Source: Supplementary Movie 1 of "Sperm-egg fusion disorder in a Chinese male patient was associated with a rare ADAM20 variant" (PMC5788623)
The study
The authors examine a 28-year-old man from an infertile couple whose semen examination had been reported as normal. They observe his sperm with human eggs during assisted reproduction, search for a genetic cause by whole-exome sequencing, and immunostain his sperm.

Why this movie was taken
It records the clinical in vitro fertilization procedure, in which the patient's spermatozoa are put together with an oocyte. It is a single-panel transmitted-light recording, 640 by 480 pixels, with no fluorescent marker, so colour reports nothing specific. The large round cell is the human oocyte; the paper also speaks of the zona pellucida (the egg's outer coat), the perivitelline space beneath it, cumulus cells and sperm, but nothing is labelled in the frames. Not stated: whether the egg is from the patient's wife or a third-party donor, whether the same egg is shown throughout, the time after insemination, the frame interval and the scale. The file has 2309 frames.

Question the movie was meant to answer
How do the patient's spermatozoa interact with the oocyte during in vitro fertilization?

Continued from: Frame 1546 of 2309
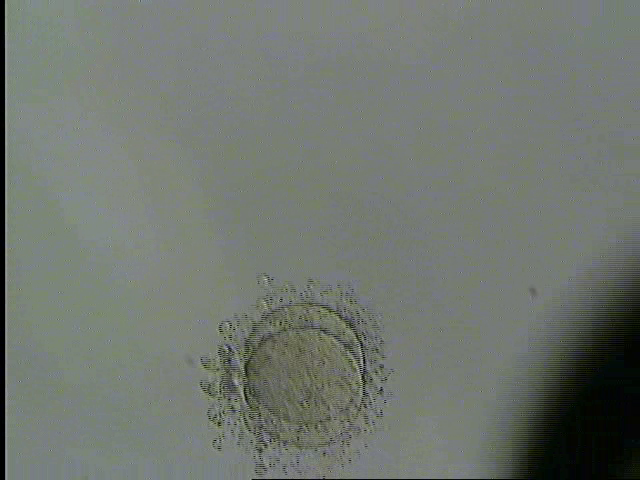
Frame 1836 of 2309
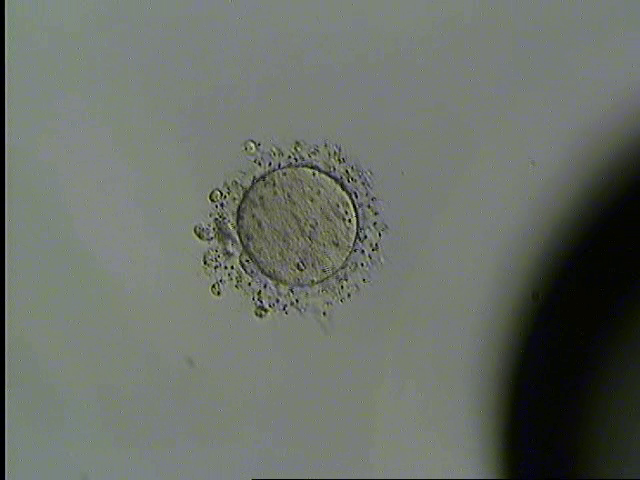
Many sperm swim between this oocyte's zona and its plasma membrane. Through the long view to frame 1836, dark heads and striped patches slide along the margin in the narrow perivitelline gap, while the bodies further out stay put apart from the egg's slow drift. The egg has let sperm through in numbers, as would happen if none had fused and triggered the zona's block.

This is almost certainly the crowded egg of frames 136 to 286: its coat matches if turned about 30 degrees. Most of that turn happened out of view; here the egg turns another 3 to 4 degrees by about frame 1700, then stops. Bound sperm may have turned it, although handling intervened.

Free sperm are motile as well. One crosses below the egg in a smooth arc from frame 1565 to 1725. Another leaves the coat at about frame 1773 and swims straight away, covering an egg diameter in under 50 frames. My earlier view that some medium was bare because sperm had lost motility was too strong.

A lens-shaped body in a crescent at the margin is probably a polar body. No pronuclei appear.

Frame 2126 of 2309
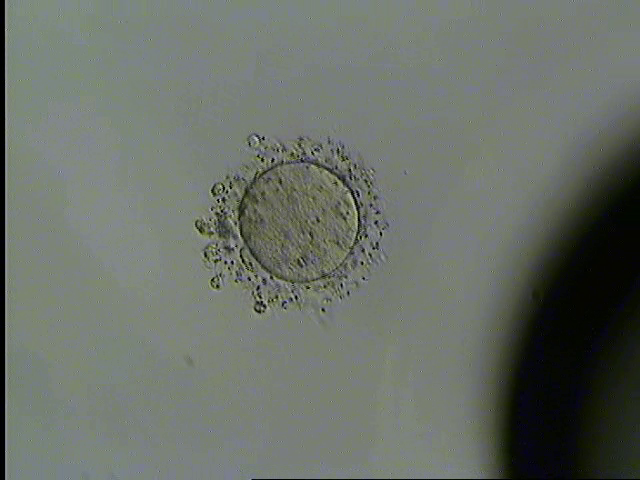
Sperm go on swimming in the perivitelline space and none is seen to fuse. Between frames 1836 and 2126, dark heads travel along the plasma membrane in both directions around most of the egg, stopping, turning back and passing through the crescent beside the probable polar body. Over the same frames the bodies in the outer coat hardly move at all. The striped patches along the lower and right margin are therefore mostly fast-moving sperm inside the zona, not heads twitching at its outer face.

This makes weak propulsion or failed zona opening a poor explanation here. A defect in sticking to or fusing with the egg membrane fits better: in mice, sperm lacking SPACA6 or TMEM95 accumulate in this space without fusing (PMC7093486, PMC7295574). An egg that had already fused with one sperm could also hold extra ones, but it should then usually form pronuclei, and none is seen.

The egg and its cumulus creep together and turn back by a degree or two. The faint body near the bubble at frame 1836 is the sperm that left the coat; it keeps swimming outward, fading by about frame 1873. No second polar body appears.

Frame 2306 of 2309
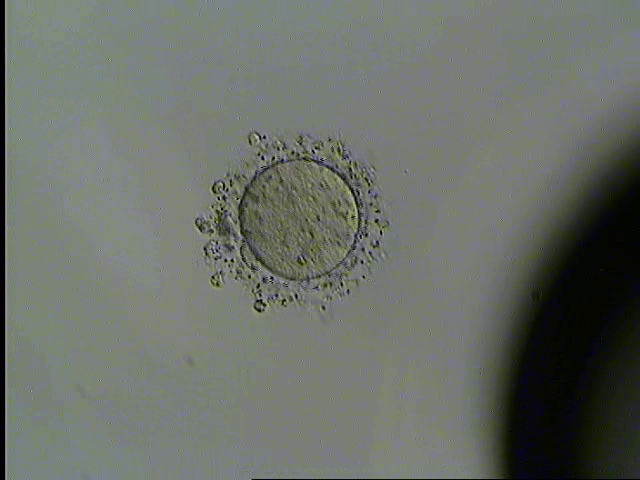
Sperm are still swimming beneath the zona when the recording ends, and the oocyte still shows no response. From frame 2126 to 2306 dark heads keep moving along the plasma membrane in the perivitelline space, while the outer bodies stay fixed in the coat. The striping at the sharp margin cannot come from movement of the whole egg, because the coat beside it stays clean, so these sperm are alive. They repeatedly contact or pass close to the membrane without staying there or disappearing into the egg.

A free sperm enters the medium well below the egg at about frame 2241 and swims a curved path to the end; another passes near frames 2133 to 2169. The egg and its cumulus creep together by a tiny amount without measurable turning.

No pronuclei, second polar body or cleavage appear. Overall, the movie supports motile sperm that bind and cross the zona in several eggs and then fail at the egg membrane, probably at adhesion or fusion. It cannot show which molecule fails, and it cannot exclude that one sperm fused unseen but failed to activate the egg. Many other sperm never leave the coat.

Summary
Human sperm must cross the cumulus, bind and penetrate the zona pellucida, then fuse with the oocyte. Here they complete the first steps in several eggs but not visibly the last. The frame interval is unknown, so times are frame numbers. Many sperm-like bodies sit still in the coats of every egg shown as the operator moves around the dish. In some eggs, other sperm move in the thin perivitelline gap against the plasma membrane: clearly in a crowded egg (141 to 285, and again 1565 to 2306, when almost certainly the same egg is back) and in an egg with a probable polar body (1045 to 1357), and probably in two others (541 to 613 and 769 to 805). A sparse egg shows none (769 to 865). Free sperm swim at 249, from 989, at 1565 to 1725, 1773 to 1873 and 2133 to 2306. Two eggs turn slowly (141 to 285, 1433 to 1489). No pronuclei, second polar body or cleavage is seen.

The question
The movie answers this largely. The patient's sperm are motile, bind the zona in large numbers and cross it, then swim along the plasma membrane without visible fusion. The strongest evidence is that dark heads travel around the egg within a narrow ring just outside the membrane, some through about 40 degrees, while the outer coat stays fixed (1045 to 1357 and 1837 to 2306). This points to failure at membrane adhesion or fusion. In mice, sperm lacking SPACA6 or TMEM95 likewise gather in the perivitelline space without fusing (PMC7093486, PMC7295574). It argues against an inability to penetrate the coat, as in CatSper-deficient human sperm (PMC10760960), at least for these sperm. A fusion followed by failed egg activation is not excluded, and most sperm stay in the coat.

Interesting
First, several sperm share one perivitelline space (1837 to 2306). Without fusion the zona's block may never be set, so more sperm keep entering. I am fairly confident of the entry, less of the reason; staining cortical granules and cleaved ZP2, and counting sperm under the zona with donor sperm as control, would test it.

Second, eggs differ: the sparse egg has no movement under its zona (769 to 865), while the crowded egg is full of it. Sperm number, zona maturity or time since binding could differ. The difference is clear, its cause is not; staged eggs inseminated with counted sperm would help.

Third, sperm slide along the membrane and leave rather than sticking (1145 to 1228). They may lack an adhesion or fusion protein, or may not have completed the change that exposes IZUMO1. Confidence is moderate. Immunostaining acrosome-reacted sperm for IZUMO1, SPACA6 and TMEM95, a zona-free egg assay, and injection of sperm into eggs would separate failed adhesion, failed fusion and failed activation.

